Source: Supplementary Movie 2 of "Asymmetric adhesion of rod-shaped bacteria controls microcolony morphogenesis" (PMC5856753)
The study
The authors film rod-shaped bacteria (Escherichia coli and Pseudomonas aeruginosa) multiplying on a surface, and use time-lapse imaging, laser ablation, force microscopy and simulations to ask what part attachment to the surface plays in how a small colony (microcolony) forms.

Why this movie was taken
It shows an E. coli mutant, Δ4adh, lacking four proteinaceous surface appendages: flagella, antigen 43 (Ag43), type 1 fimbriae and curli. It is to be compared with a wild-type microcolony filmed in another movie. Bacteria are confined between a glass coverslip and an agarose pad made with LB medium. Single panel, phase contrast, no fluorescent marker: cells appear dark on a grey background, with a bright halo that comes from the optics. The clock at the top gives hours and minutes, from 00:00 to 04:48. The description states one image every 3 min, but the number of frames in this file suggests about 4 min per frame, so trust the printed clock. Scale bar 10 µm.

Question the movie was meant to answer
How does a microcolony of bacteria lacking these appendages grow on the surface, and what are its shape and cell arrangement over time?

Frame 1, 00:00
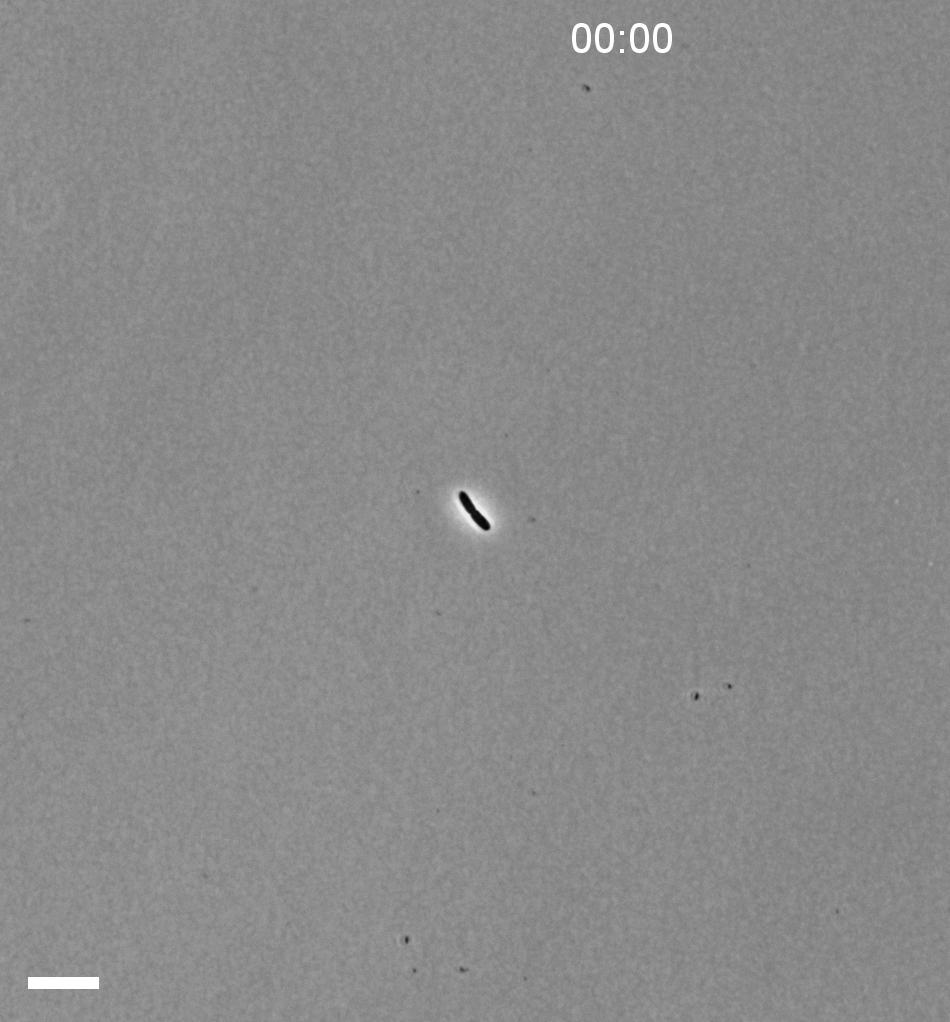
The founder of this colony is one E. coli Δ4adh cell, or a pair that has just separated, pressed between glass and LB agarose. E. coli grows by inserting new wall along its sides while keeping its width nearly constant. At mid-cell, an FtsZ-organised division machinery then builds a septum and two new poles. In rich medium at warm temperature this typically takes 20 to 30 minutes, so hours of growth can yield a large clone. Because daughters are born end to end, every elongating rod pushes on its neighbours, while friction and adhesion to glass and agarose resist. That contest should decide whether rods stay in a line, buckle, slide side by side or are forced into a second layer. This mutant lacks flagella, Ag43 (which sticks cells together), and the fimbriae and curli that bind surfaces, so the movie asks what growth and steric contact do when this anchoring is reduced. Other adhesive contacts, such as polysaccharides, may remain.

Right now the founder is late in division: the rod is about 6 µm long, with a clear waist at its middle and a slight bend there. Phase contrast cannot show whether the cytoplasms are already separated. No other bacteria are evident nearby, so the colony should be clonal.

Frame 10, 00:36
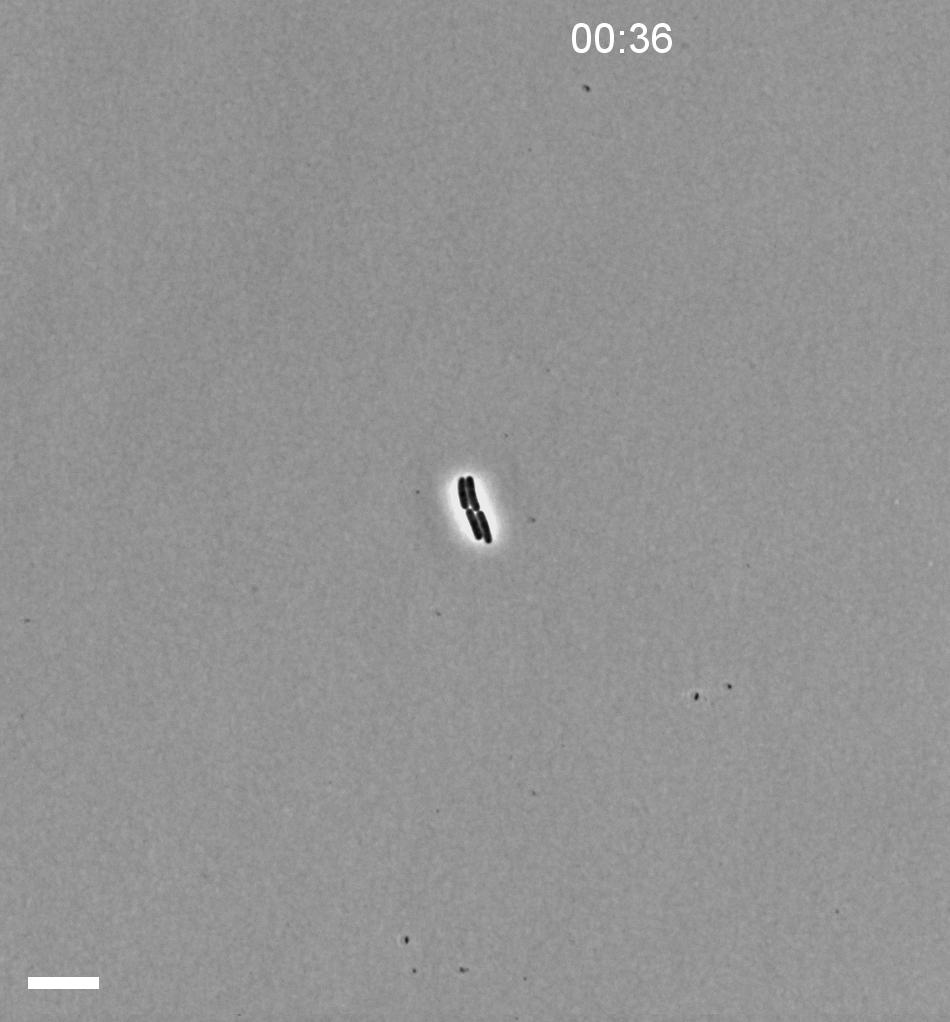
The founder's two daughters have converted growth along one axis into side-by-side packing, and each has then divided, giving a flat four-cell array. By 00:08 the sisters are separate and kinked at their new poles. These poles then slip past each other, so by 00:24 the rods lie alongside for most of their length. Meanwhile the outer, old-pole ends barely spread although both cells lengthen, so overlap absorbs the growth. Elongation against the off-axis contact probably drives this slip. Old poles gripping the surface more firmly would favour it, as could attraction between flanks or agarose pressure; Ag43 cannot be the glue here.

By 00:32 both sisters have divided almost together, about 25 to 30 minutes after the founder's separation, so loss of the four appendages leaves growth brisk. The new end-to-end pairs are already bending at mid-colony. Wild-type E. coli also commonly forms four-cell arrays, so this stage alone does not reveal a mutant defect.

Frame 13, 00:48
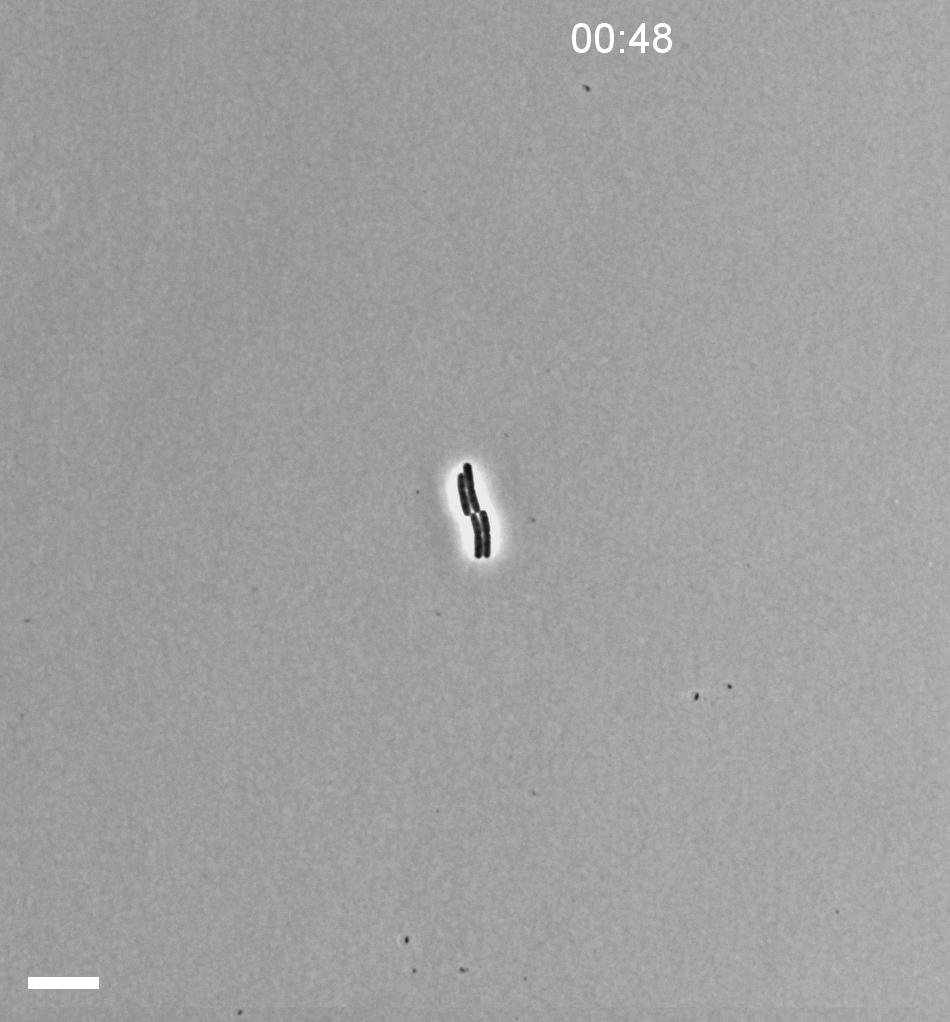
The four cells are now spending their growth on lengthening the array: its end-to-end length rises from about 10 to 13 µm in 12 minutes, while it stays two cells wide. Both outer ends move outward by about 2 µm, unlike in the first round, when overlap absorbed elongation. Any grip at those older poles is therefore yielding to growth here, which weakens firm polar anchoring as a general explanation.

Compression is probably still being relieved at the central junction, where the two pairs meet pole to pole. One pair pivots almost as a unit and shifts sideways by roughly one cell width, so an inner rod now abuts its diagonal neighbour and the array becomes a shallow S. Flank contact persists, although the rods in the other pair slide into a stagger, so they are not locked together. Faint waists in some cells suggest that the next septa are forming, but no new separation is clear.

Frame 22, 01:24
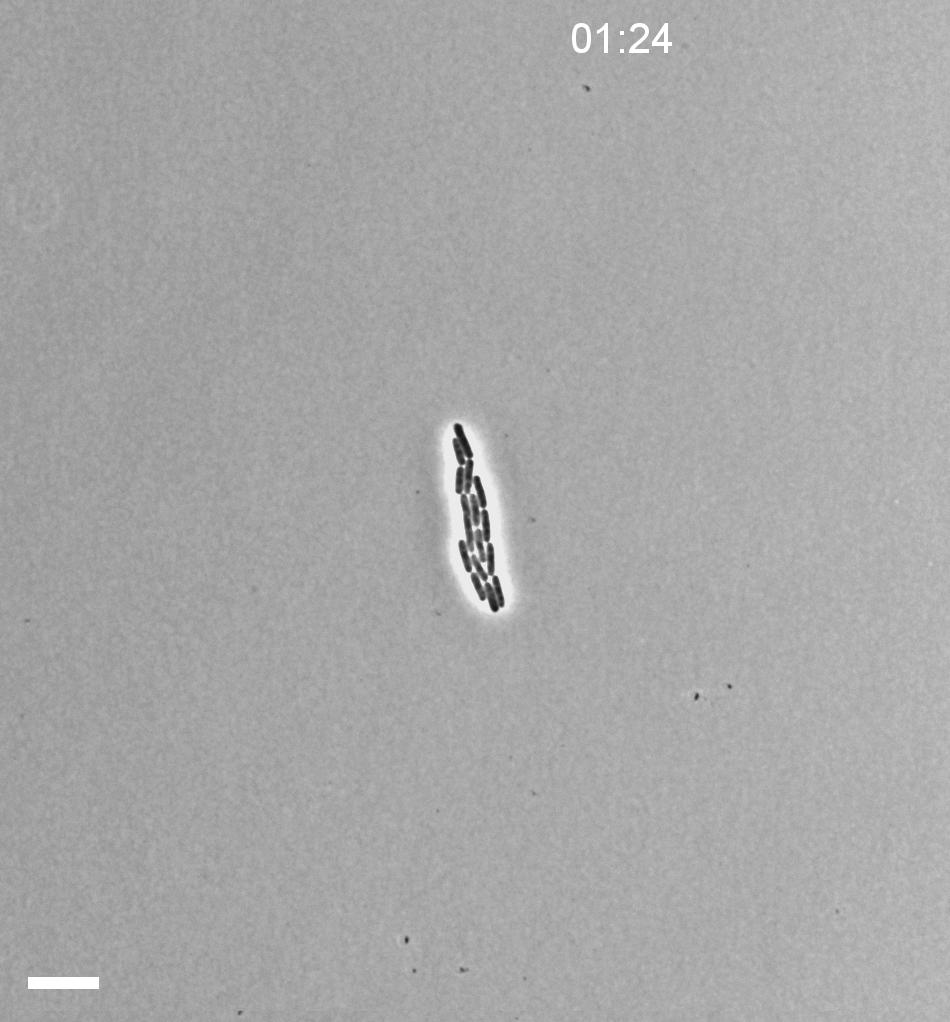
The clone keeps doubling, from four cells to eight by 00:56 and roughly sixteen by 01:24, so a generation still takes about 25 minutes. It spends this growth in two ways. Until 01:04 the rods push mainly along their shared axis, and the two-cell-wide file lengthens from about 13 to 21 µm.

By 01:08 the terminal rod at the tail end has hinged, its inner pole swinging out to one flank, and by 01:12 it has divided. Extension then nearly stalls: from 01:08 to 01:20 the file gains only about 1 µm, with both ends almost still, while the colony becomes about three cells wide. Accumulated axial load, with friction summed along a longer file, probably makes such folding easier than pushing the ends outward. Lengthening then resumes, to about 27 µm.

The rods remain largely aligned in one layer, with small gaps where tilted groups meet. The colony is unusually slender: in the wild-type movie a colony of the same footprint, about 80 µm², is only about 17 µm long, and it doubles equally fast. Weaker anchoring would fit, though this compares one colony of each strain.

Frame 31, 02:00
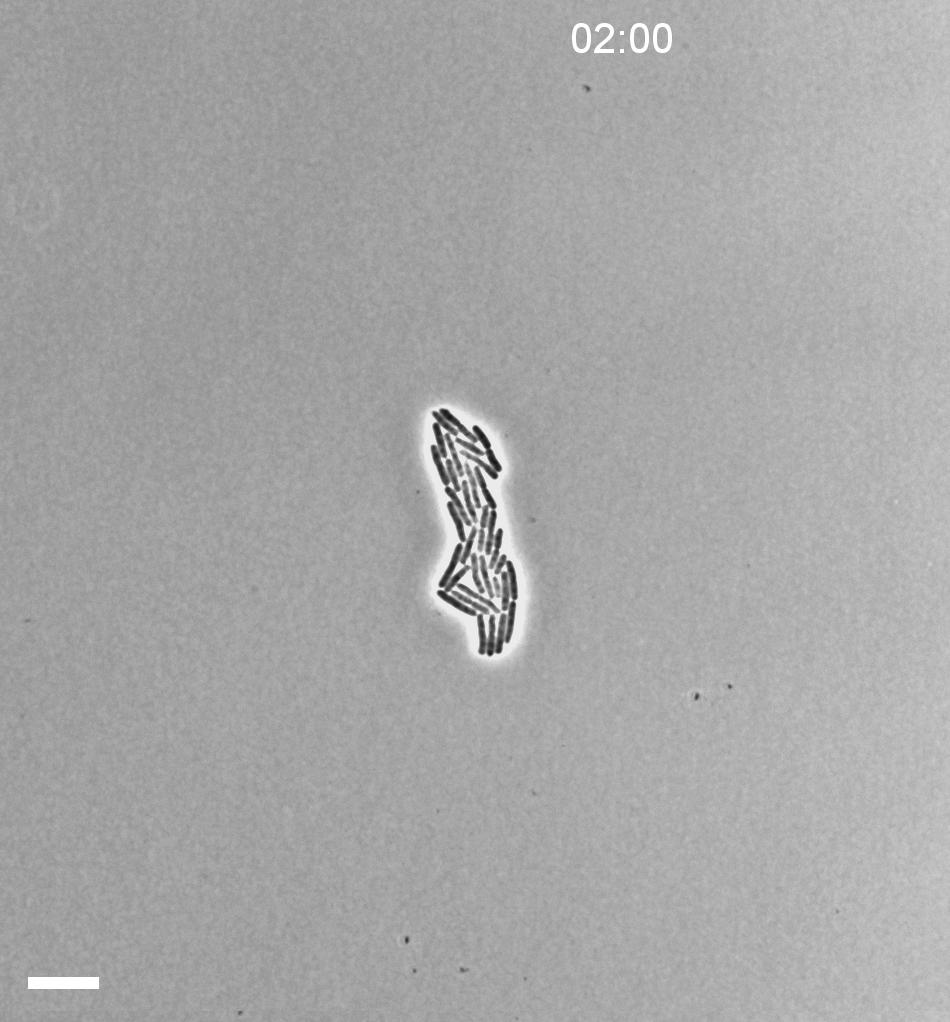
The clone now spends much of its growth on folding and widening. From about sixteen cells it reaches roughly 40 or more by 02:00, yet its length rises only from about 26 to 34 µm, at a fairly steady pace, while its width roughly doubles. Every rod elongates, so axial load probably builds up faster than the ends can slide outward against drag.

Pole-to-pole contacts act as hinges. Near the head end, the terminal pair tilts by 01:28, and by 01:52 neighbouring rods form a V jutting from one flank. Near the other end, a bundle rotates from about 01:44 and by 02:00 forms a sharp V on the opposite flank, enclosing a cell-free gap. Flank-aligned rods turn together, as steric packing predicts, but this does not exclude residual attraction.

The colony still looks single-layered. Loss of the four appendages therefore does not prevent buckling; local grip on the glass or agarose may still pin some cells.

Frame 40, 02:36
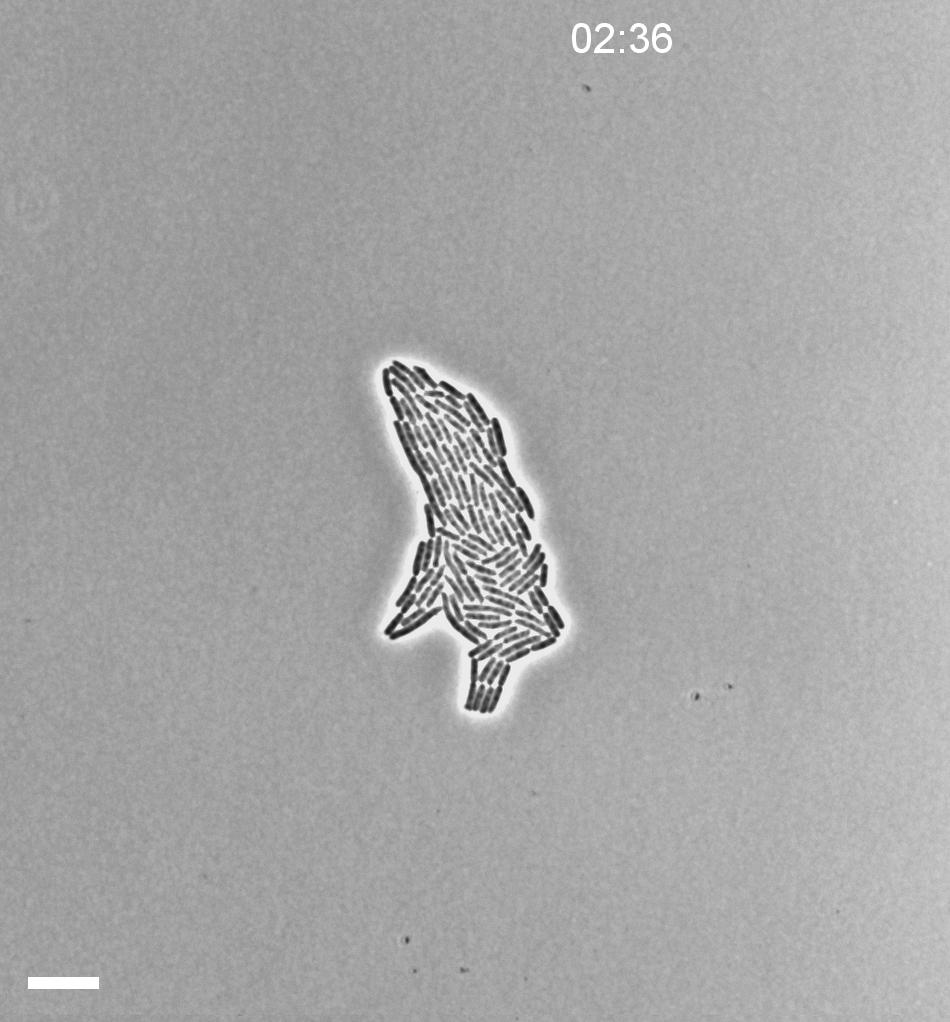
The clone now lengthens faster while also widening. It grows from more than 40 cells to roughly 130, and its span rises from about 35 to 51 µm. Both ends are driven outward by 8 to 9 µm. The tail rods stay side by side and move as a raft, probably pushed by growth behind them.

Two domains emerge. Toward the head, the earlier flank V and jutting rods are drawn into a broad aligned block, probably because growing neighbours shear and rotate them parallel. Toward the tail, bundles lie at sharp angles. A new hinge appears on the opposite flank by 02:12 to 02:16 and sharpens into a V by 02:24. The older V folds shut: its two arms and the rods between them pack together, so the gap it enclosed is nearly filled by 02:36. Meanwhile its tailward arm swings on a pole-to-pole hinge away from the next bundle, which opens a cleft to the outside from about 02:20. The V's tip travels about 9 µm, which argues against firm pinning there.

These bundles thus pivot at their pole contacts while staying stuck flank to flank, which steric forces alone could produce and which needs no Ag43. No second layer is evident, so growth still escapes sideways.

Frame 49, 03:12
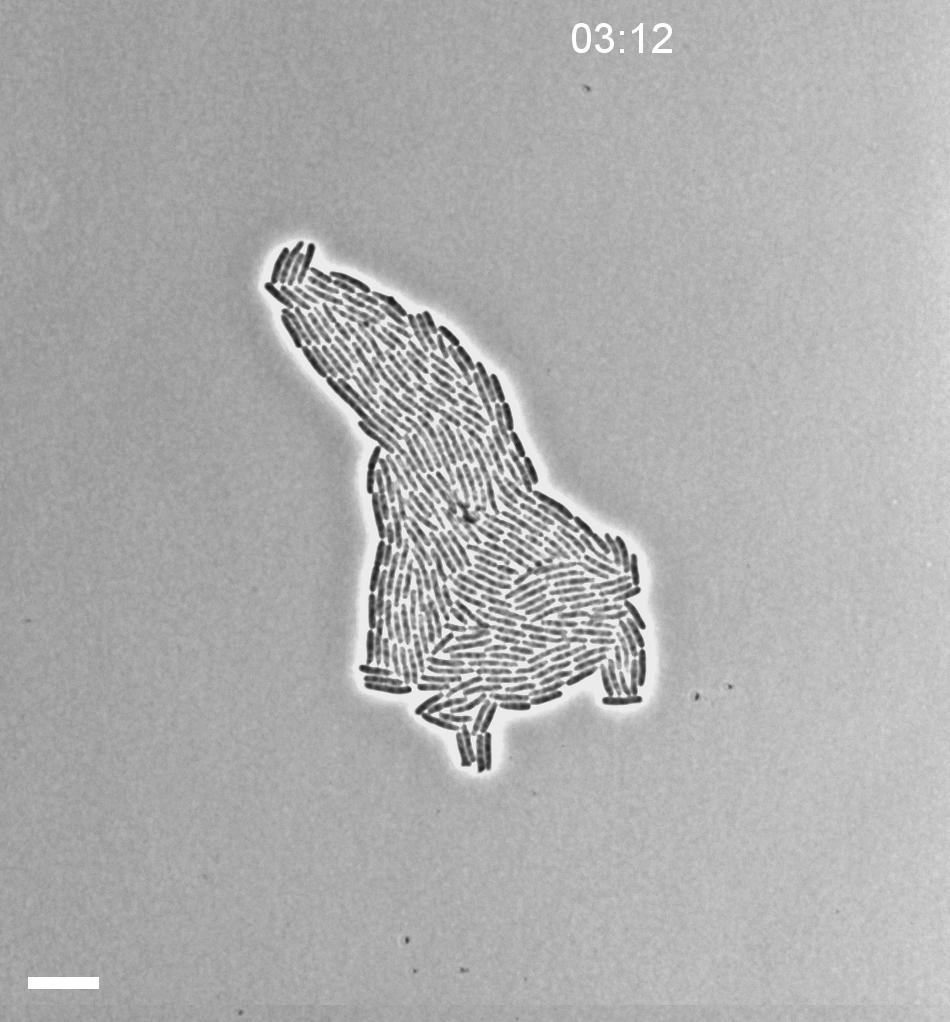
The clone now grows both outward and into its own gaps, and its interior may be starting to run out of room. It reaches roughly 350 cells; its span rises from about 51 to 79 µm and its tailward half widens from about 24 to 40 µm. The footprint still doubles about every 25 minutes, so nearly all growth is going into the single layer. The head end advances about 20 µm, the tail only about 8, because growth near the tail is largely spent on folding and widening.

The earlier flank V broadens into a file of parallel rods, and growth from both sides fills the cleft beside it until it is nearly closed at 03:12. The opposite V lengthens, then folds tailward after 03:00, enclosing a new bay. A bundle at the head tip also hinges by 03:08.

A small dark spot appears by 02:52 where bundles meet at an angle in the tailward half, and fades by 03:12. A second, near the colony's centre, appears at 03:04 and enlarges by 03:12. These are probably rods tilting upward under compression, and the fading suggests that a tilted rod can lie down again, though a damaged cell or debris could look similar. No spreading second layer is visible yet.

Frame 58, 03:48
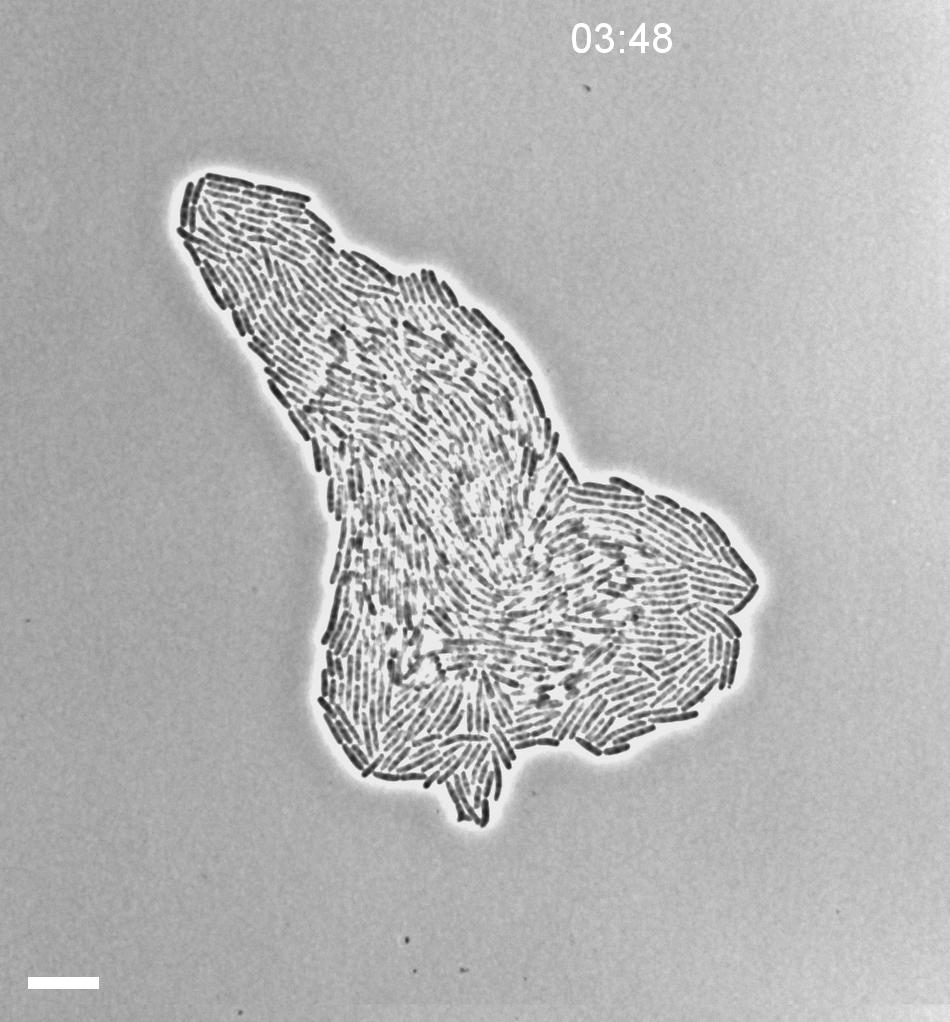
The colony's crowded interior has now buckled into a second layer. The central spot seen at 03:12 becomes a cluster of overlapping rods by 03:16 to 03:20, supporting the earlier guess that rods there were tilting upward. The layer spans the waist by 03:28 and occupies most of the interior by 03:48, about 60 µm end to end. That is too fast for those first cells multiplying alone, so rods at its edge are probably being squeezed up too; separate dark spots ahead of the front fit this. From 03:20 the footprint doubles only every 40 minutes or so, as expected if part of the growth goes upward.

Compression probably peaks inside because each cell must push a long train of neighbours against friction, until lifting the agarose is easier; other E. coli colonies under agarose also escape near their centre (PMC4208374). The head tip and outer lobes remain single-layered, where growth can still escape sideways. Span rises from about 79 to 99 µm, tailward width from about 40 to 61 µm, and growth closes the cleft and bay.

Losing these appendages does not prevent layering but may postpone it. In the wild-type movie, rods overlap by about 620 µm² of footprint, against roughly 1,800 µm² here. This is one colony of each, and pad stiffness also shifts this threshold (PMC4208374).

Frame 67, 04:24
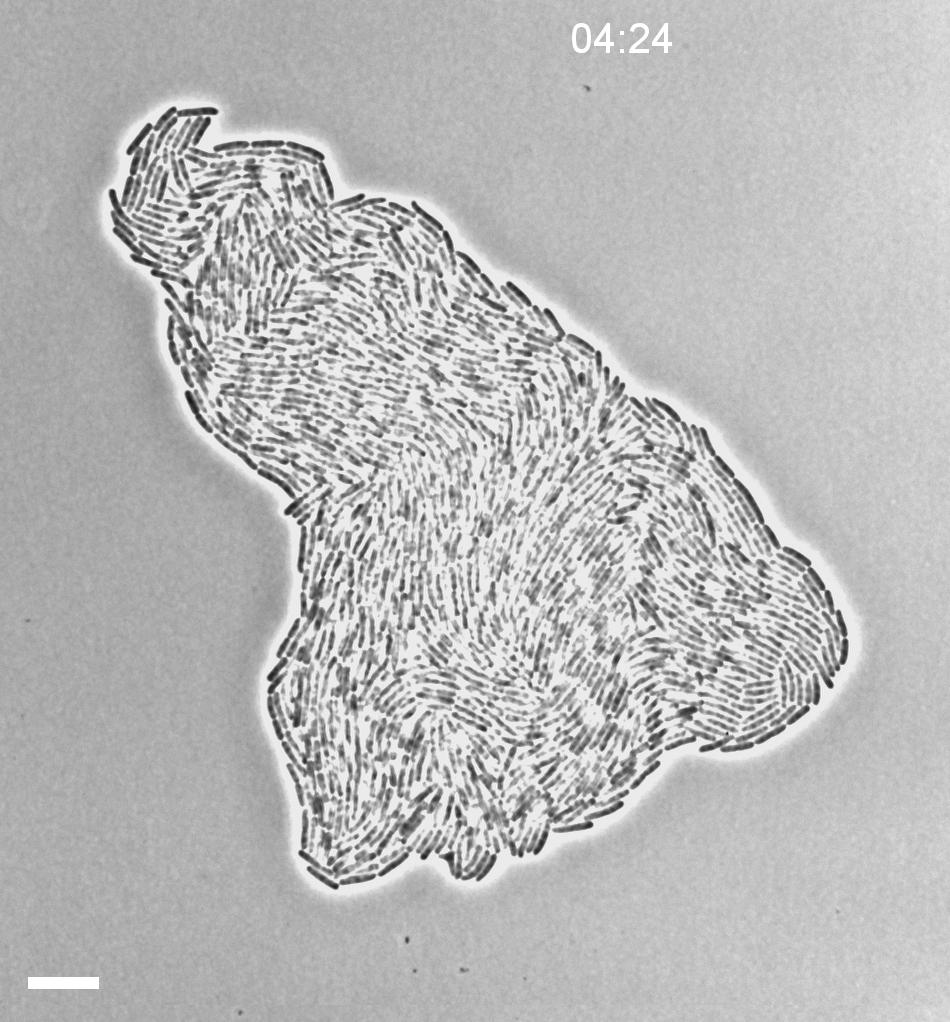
The colony now grows upward and outward together: the second layer overtakes most of the expanding base. At 03:48 the head and side lobe were largely one cell thick. By 04:08 overlapping rods reach the head's neck, and by 04:24 only patches near the rim, the curled head tip and the outer side lobe still look single-layered. Some interior rods may lie in a third layer, but phase contrast cannot count layers here.

The footprint grows roughly 1.7-fold in 36 minutes, less than the 2.5-fold or more expected if doubling still takes about 25 minutes. The shortfall probably went into upper layers, although slower growth could contribute.

Lateral escape persists. The neck widens markedly, the tailward half reaches about 80 µm, and the notch between neck and side lobe fills after a bundle there folds in around 04:16. The colony thus becomes less slender, while the head tip hinges into a hook, so buckling continues at the free edge. Edge rods mostly lie along the rim, probably turned by pressure from behind.

